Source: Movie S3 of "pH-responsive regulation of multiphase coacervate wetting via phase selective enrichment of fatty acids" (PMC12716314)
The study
The authors make cell-free droplets from two polymer-rich liquid phases, as models of biomolecular condensates. The droplets are prepared with PDDA/PAA as the inner phase and DEAE/PAA as the outer phase. They add a fatty acid, linolenic acid (LA), and vary its concentration and the pH.

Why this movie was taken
To film the droplets with 2.5 mM LA under two pH conditions. Red is Nile red in LA micelles, marking the LA/DEAE/PAA phase; green is pyranine, a pH-sensitive dye held in the PDDA/PAA phase. Left: LA at pH 9.3 (caption: upon addition of LA; the main text describes adding pH 10 buffer to droplets already containing LA, so the exact trigger is unsure), 24 times real time. Right: pH falling as atmospheric CO2 dissolves, 205 times real time. Fluorescence, 40x, scale bar 5 µm. Each panel has its own clock in ms; the left runs to about 363 s. The right panel is blank in the last frame.

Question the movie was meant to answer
Does the arrangement of the red and green phases relative to each other change under each pH condition, and if so how and how fast?

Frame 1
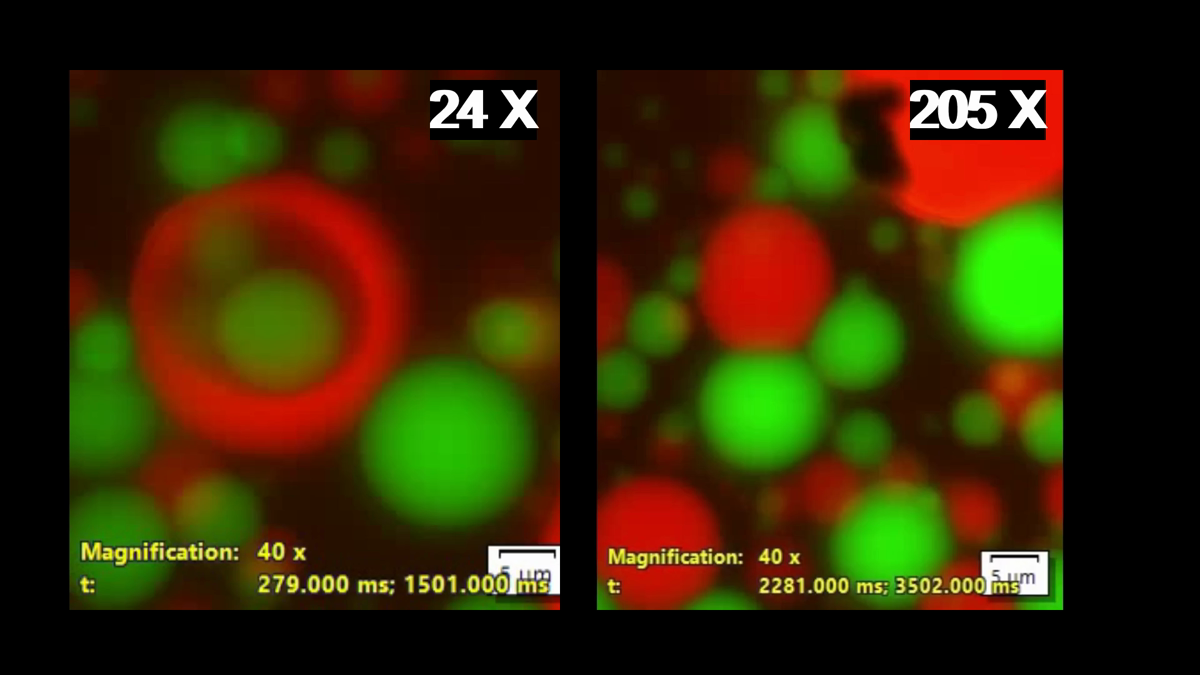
These cell-free droplets model multiphase condensates. Polyanionic PAA pairs with two polycations, PDDA and DEAE, making two liquids that do not mix, with the DEAE phase normally wrapped around the PDDA core. Nile red in linolenic acid (LA) micelles marks LA/DEAE/PAA, and pyranine marks PDDA/PAA. Arrangement depends on the interfacial tensions between the two phases and the surrounding solution: a shell engulfs a core only when that lowers total interfacial energy. pH can shift this balance, since it sets the charge of LA's carboxylate and of DEAE's amines, whereas PDDA's quaternary amines stay charged. The experiment asks whether pH rearranges the phases.

At pH 9.3 (left, 0.28 s), one large droplet still looks core-in-shell: a thick LA/DEAE/PAA ring surrounds a PDDA/PAA sphere and a fainter, smaller one. The weakly labelled gap between core and ring may be a dilute, vacuole-like space, which one focal plane cannot prove. Many PDDA/PAA droplets already lie outside without an obvious shell, so the population is mixed.

In the sample where CO2 will lower the pH (right, 2.28 s), the phases are mostly separate spheres. Some neighbours abut, one pair along a nearly flat contact, suggesting partial wetting rather than engulfment, though overlap in depth could mimic contact.

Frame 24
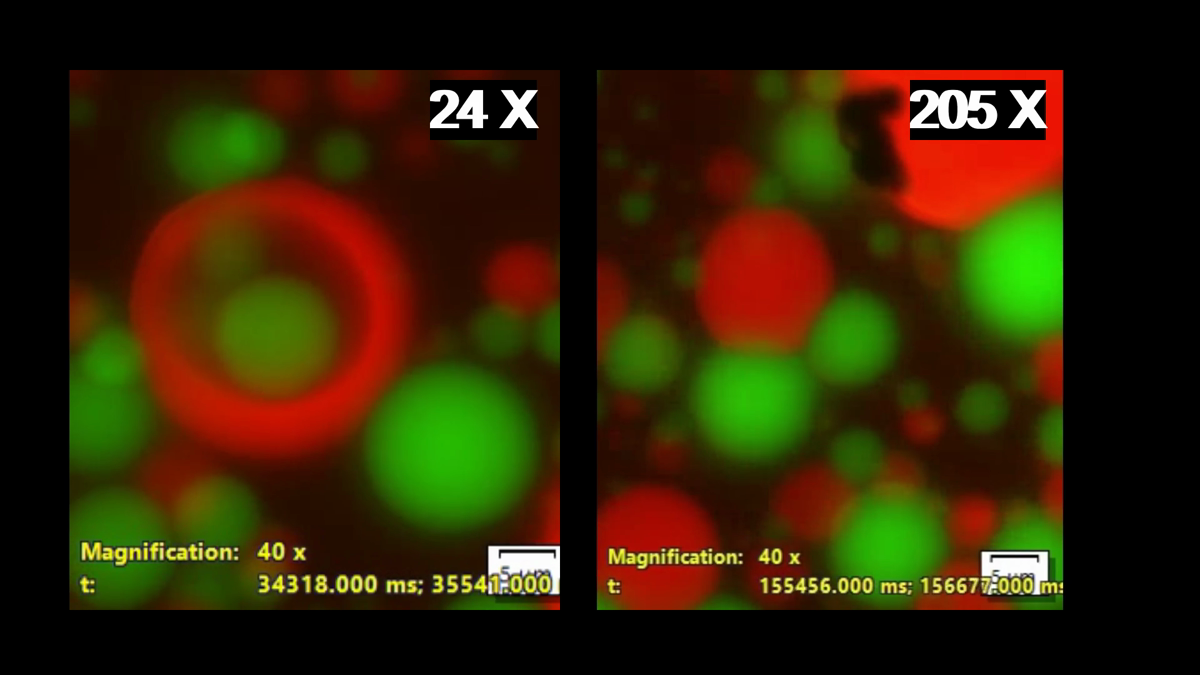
In the acidifying sample, the phases have not rearranged after about 155 s: the LA/DEAE/PAA and PDDA/PAA droplets stay side by side, and the central pair keeps its nearly flat contact. The pyranine signal of the PDDA/PAA droplets falls by about a fifth. Protonation weakens pyranine under blue excitation, but PDDA/PAA at pH 9.3 dims just as fast over the first 34 s (about 4% in each sample), so shared bleaching explains the fall at least as well. Pyranine's pKa is about 7.0-7.9 in other media (PMC9032885), so it would also respond weakly near pH 9. If pH is falling, it has not yet favoured engulfment.

PDDA/PAA is nevertheless a fluid that fuses with its own kind. Between 116 and 127 s, two small PDDA/PAA droplets beside the central cluster merge into one larger, rounded droplet, and a small bump on one central PDDA/PAA droplet disappears, probably by coalescing with it. Small droplets also drift in and out.

At pH 9.3, the large shell still holds both PDDA/PAA bodies at 34 s, with only small neighbours moving. That structure is therefore stable, or trapped, over tens of seconds.

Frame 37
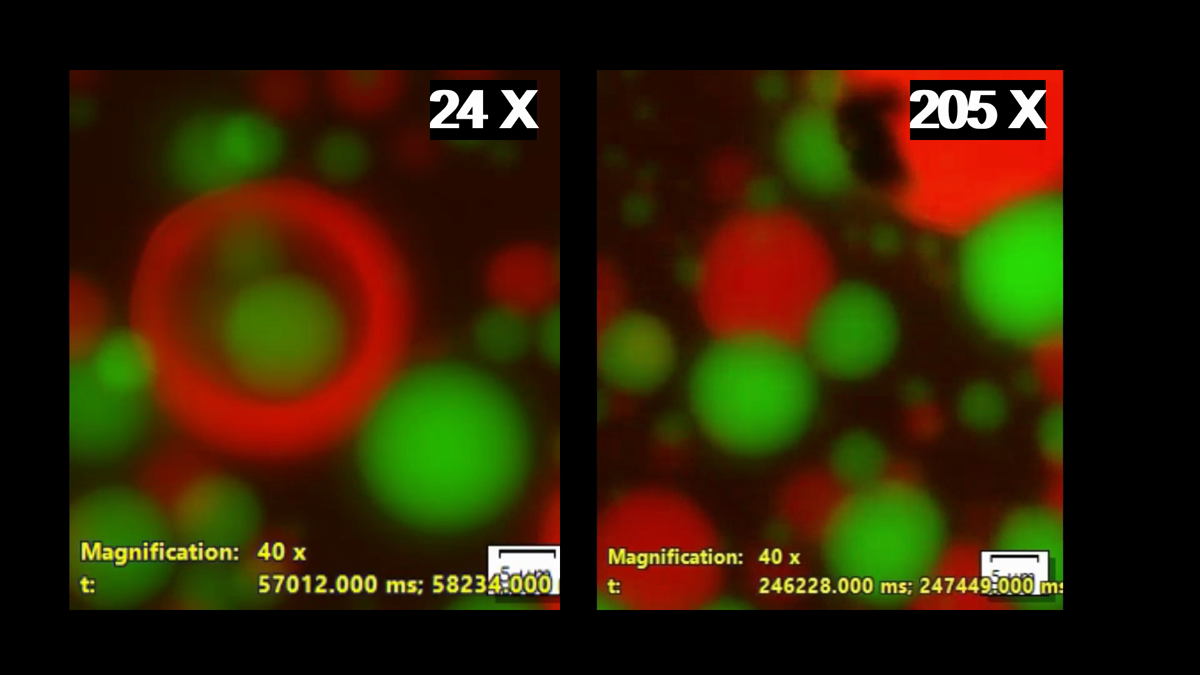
In the acidifying sample, the phases are still side by side at about 246 s, but their contacts have begun to change. The central PDDA/PAA droplet has edged toward its LA/DEAE/PAA neighbour, and its top now looks rounded and slightly pressed into it, where the boundary was nearly flat. This could be early wetting, with the LA phase starting to bend around the PDDA phase, but a small drift or focal shift could look the same. Pyranine falls only a little further (about 6%), and at equal clock times PDDA/PAA at pH 9.3 dims as much (about 7% by 57 s in each), so it gives no evidence of acidification.

Lower down, a small LA droplet between two PDDA/PAA droplets stretches toward an LA body at the field edge at 218 s and is gone by 229 s. It probably coalesced with it, showing that the LA phase remains fluid and fuses with its own kind.

At pH 9.3, the shell persists to 57 s. The fainter PDDA/PAA body inside has drifted closer to the larger one without fusing, consistent with a fluid interior.

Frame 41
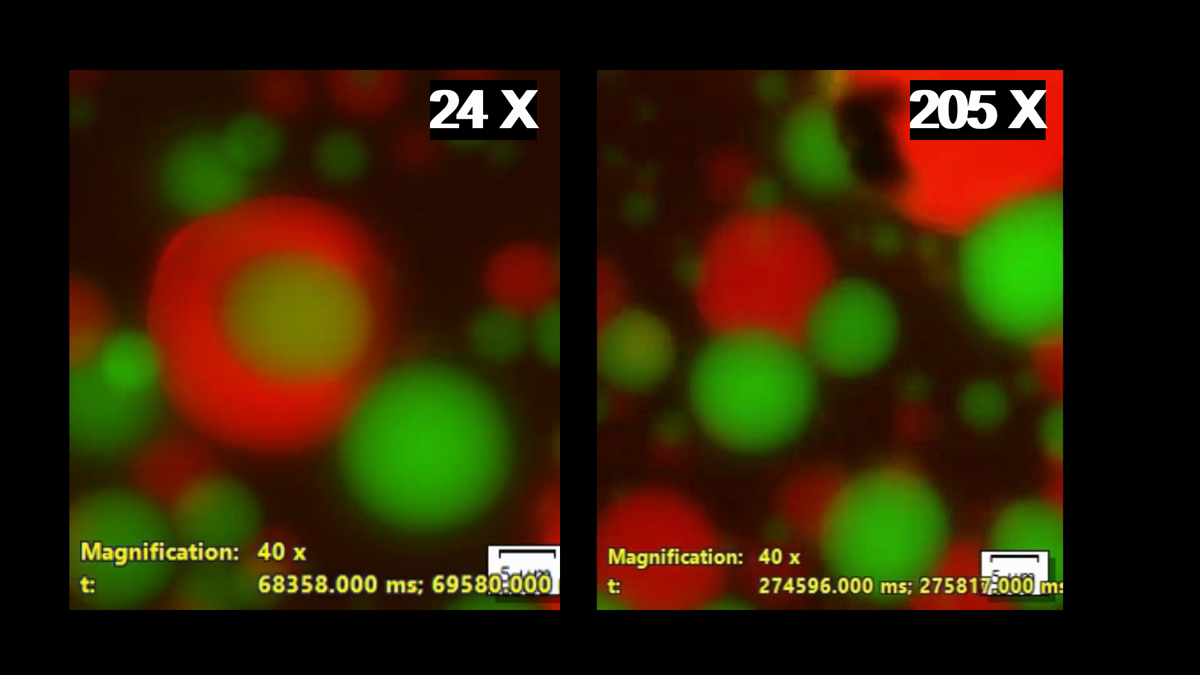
At pH 9.3, the core-in-shell droplet collapses and then starts to lose its symmetry. Between 57 and 63 s the weakly labelled interior vanishes, the droplet shrinks from about 26 to 22 µm across, and LA/DEAE/PAA closes directly around the PDDA/PAA core. This supports the vacuole reading: a dilute pocket probably burst through the shell and emptied, letting surface tension pull the liquid shell inward. The fainter PDDA/PAA body is gone and the remaining core is larger, so the two probably coalesced as they were pushed together, though the moment of fusion is not captured.

By 68 s the core has moved to one side and elongated toward the droplet edge, where the LA layer looks thin and dim. The earlier arrangement was therefore probably trapped rather than stable. The core may be starting to exit, as expected if high pH disfavours engulfment, but it has not separated.

In the acidifying sample, LA–PDDA contacts do not advance by 275 s, which weakens the suggestion of early wetting. PDDA/PAA still fuses with itself: a small droplet beside the lower PDDA/PAA droplet merges into it between 252 and 258 s, leaving it briefly taller before it rounds.

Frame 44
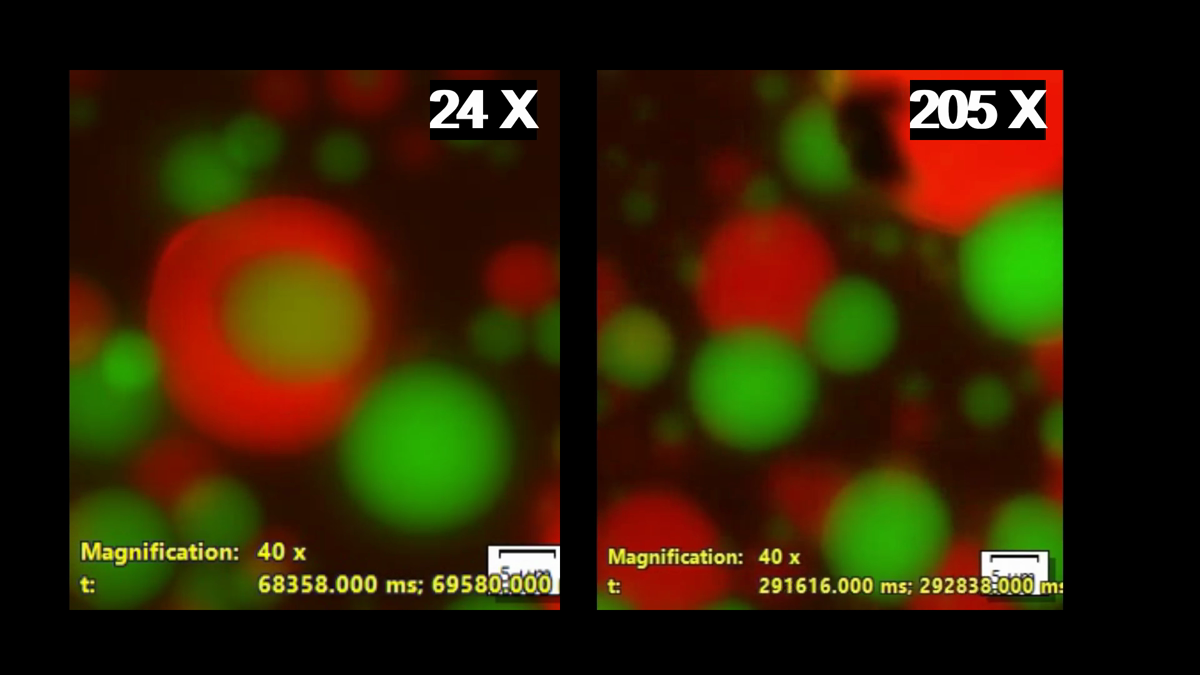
In the acidifying sample, the two phases are still side by side at about 292 s, another 17 s on. The central PDDA/PAA droplets keep the same contacts with their LA/DEAE/PAA neighbour, and pyranine does not clearly dim, so neither engulfment nor further acidification is evident.

The one local change is in a dim LA droplet beside the lower PDDA/PAA droplet, which goes from roughly round to broader and more angular, extending away from its partner. A free liquid droplet should relax to a sphere, so it is probably being pulled by a contact, perhaps starting to fuse with another LA body above or below the focal plane. Drift of an out-of-focus droplet could look the same. It does not wrap further around the PDDA/PAA surface.

At pH 9.3, the clock stays at 68 s and the image is frozen, so the off-centre core's lack of movement does not show that its exit has stalled.

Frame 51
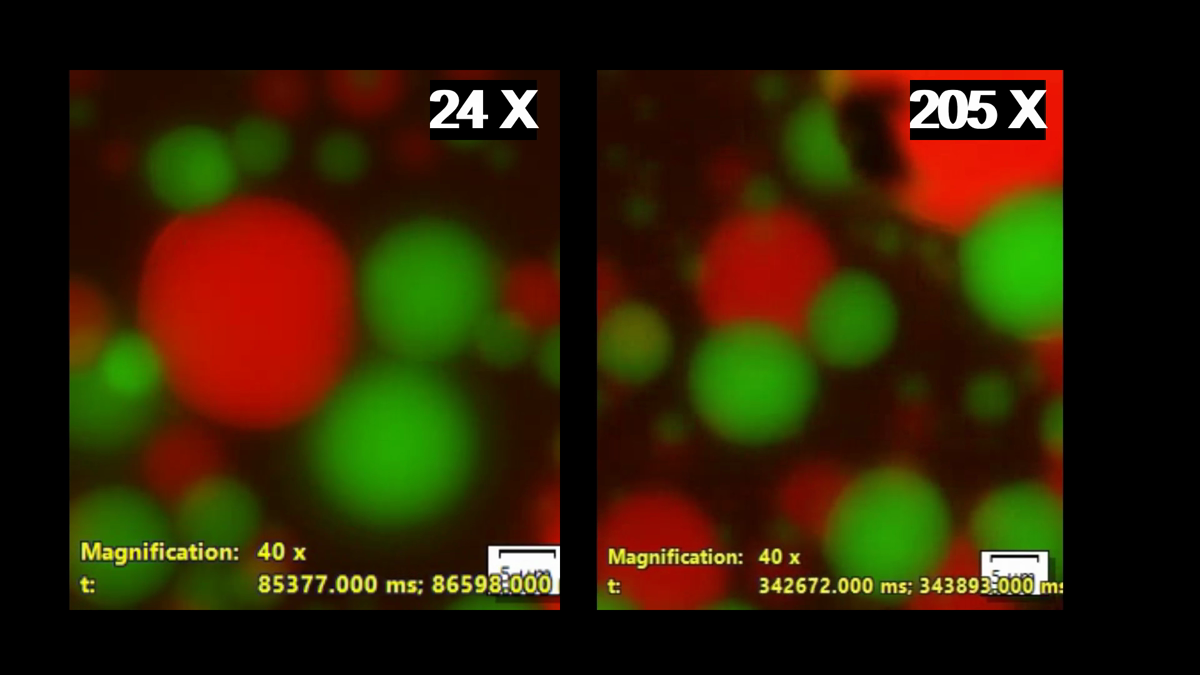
At pH 9.3, the LA/DEAE/PAA droplet expels its PDDA/PAA core, turning a core-in-shell droplet into two separate liquids. By 74 s the shell has opened on its thin side into a C shape, with the rounded core outside its mouth and a dark gap, probably dilute solution, between much of their surfaces. Exit took under 6 s. The LA phase then fills its own dent, kidney-shaped at 80 s and nearly round by 85 s, as surface tension rounds a viscous liquid. This confirms the suspected exit. High pH probably makes the LA–PDDA interface costlier than contact with solution, as LA loses protons and DEAE loses charge. The freed core sheds its Nile red overlap, suggesting LA lay above or below it. It abuts another PDDA/PAA droplet without fusing, though they may differ in depth.

In the acidifying sample, the phases remain side by side at 344 s, and the central PDDA/PAA droplet keeps its contact with its LA neighbour without engulfment. The angular LA droplet now explains itself: a small, brighter LA droplet comes into view at its corner by about 309 s, and by 337 s only one compact body remains. The two may have coalesced, but the compact body is not clearly larger, so the small one may instead have drifted out of focus.

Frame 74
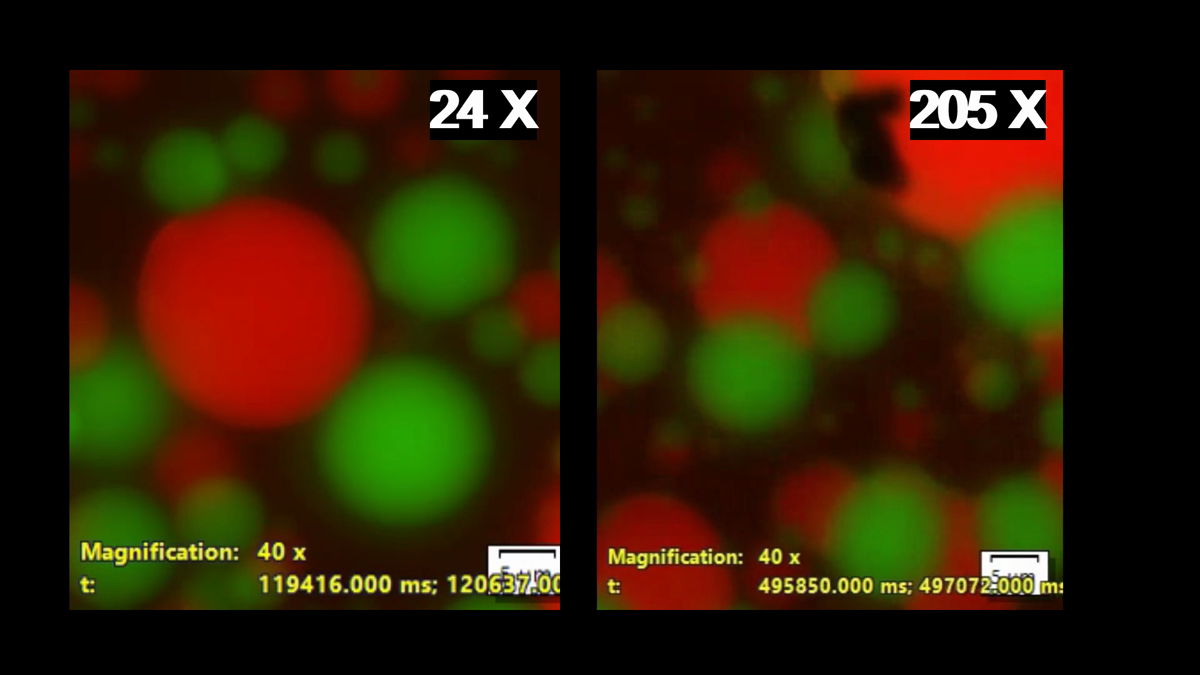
In the acidifying sample, LA/DEAE/PAA appears to be starting to wet PDDA/PAA more strongly. By 496 s it reaches further into the crevice between the two central PDDA/PAA droplets, and more of it shows between the lower pair. A small PDDA/PAA droplet carries a patch of Nile red from about 388 s. Protonation probably makes LA–PDDA contact less costly, but no droplet is engulfed yet. The geometry is the evidence here, not the dye: pyranine keeps dimming, but at equal clock times (119 s) PDDA/PAA at pH 9.3 has lost the same share, about 15%, so bleaching is enough to explain it. Nile red in the large LA body seems steady only because it is near the top of the display range.

At pH 9.3, the separated state holds to 119 s. The LA droplet finishes rounding, keeping a flattened side by a small PDDA/PAA neighbour, and no core re-enters. The two large PDDA/PAA droplets move apart, so their apparent contact was not a lasting adhesion. On the LA droplet's other side, a small bright PDDA/PAA droplet disappears between 97 and 102 s, probably fusing with the larger one it overlapped.

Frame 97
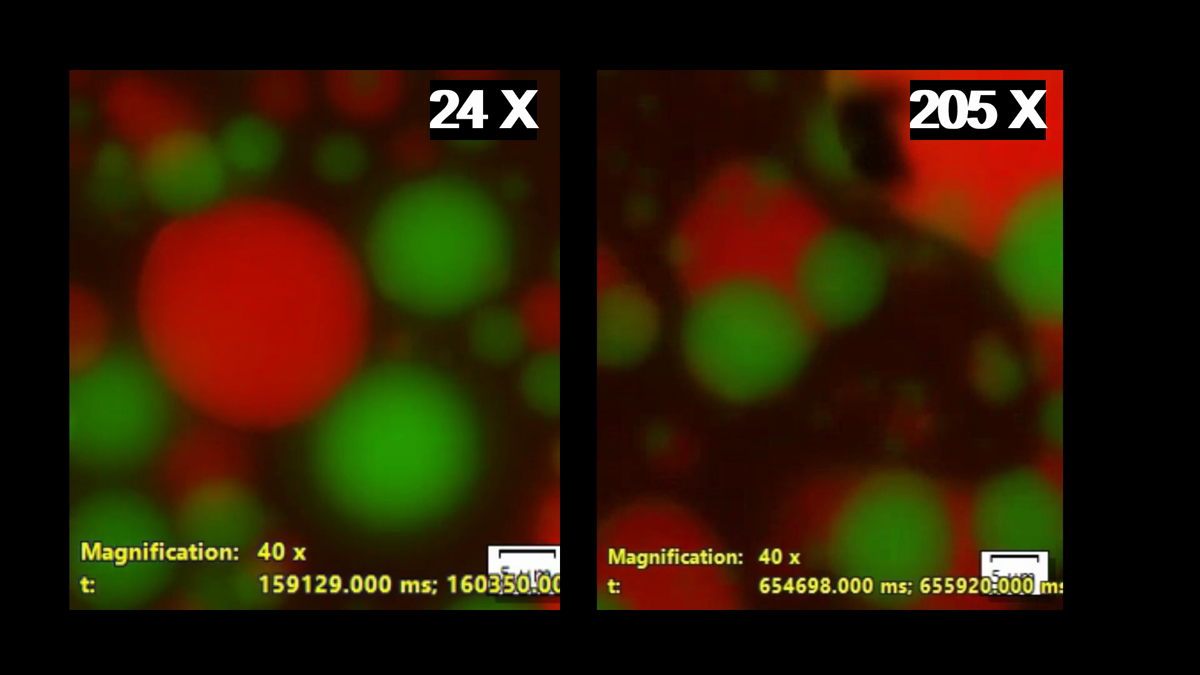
In the acidifying sample, LA/DEAE/PAA continues to spread over PDDA/PAA, though engulfment is still partial. Between 496 and 655 s the central cluster drifts as a unit, so its contacts hold. A dim LA droplet beside the central LA droplet touches it at about 524 s and merges by 536 s, leaving a peak that relaxes slowly. This adds LA volume, so part of the droplet's later broadening is growth by coalescence, not wetting. The better sign of wetting is that its two PDDA/PAA droplets sit further into it and a Nile red bridge now fills the crevice between them. As CO2 lowers pH, LA regains protons and DEAE more charge, probably making LA–PDDA contact cheaper than contact with solution. The shift takes minutes, as expected if slow acidification sets the pace. A faint pyranine patch also appears over the large LA body's edge, which could be PDDA/PAA entering it or lying above or below it. Small droplets beside the cluster fade, leaving a dark area with a curved edge, perhaps dilute solution or an out-of-focus body.

At pH 9.3, the phases stay separate to 159 s. A small LA droplet drifts in beside a PDDA/PAA droplet without visibly wrapping it.

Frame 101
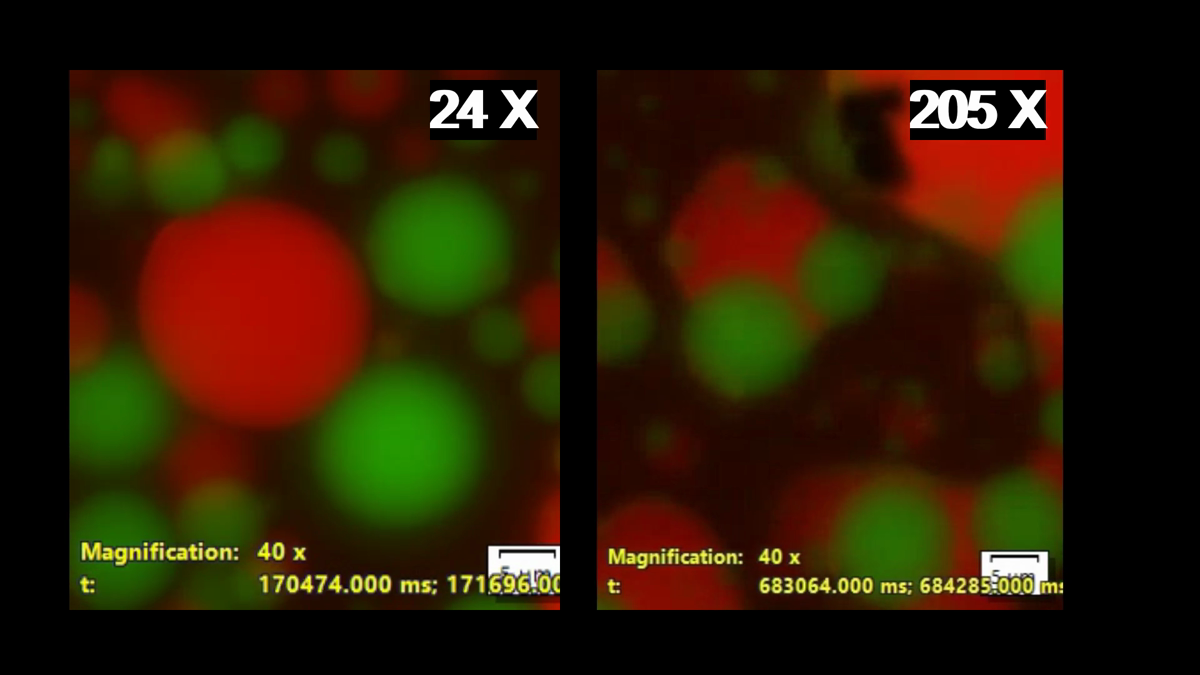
In the acidifying sample, partial engulfment holds, with little further advance between 655 and 683 s. The central LA/DEAE/PAA droplet keeps its two PDDA/PAA partners seated in its side and its bridge in the crevice between them. It has become slightly broader and more angular, so contacts with its neighbours probably still shape it, but neither partner is enclosed. This pause fits wetting paced by slow acidification, since 28 s may bring only a small pH change.

The faint pyranine patch over the large LA body's edge becomes more diffuse, which favours an out-of-focus PDDA/PAA droplet over one entering the LA phase, without settling it. Inside the dark area's edge, a small two-phase droplet loses much of its Nile red overlap as a faint second body appears beside it. The two may be shifting relative to each other or in depth, so this is not clear evidence of demixing.

At pH 9.3, the phases stay separate and essentially unchanged to 170 s, consistent with a settled arrangement.

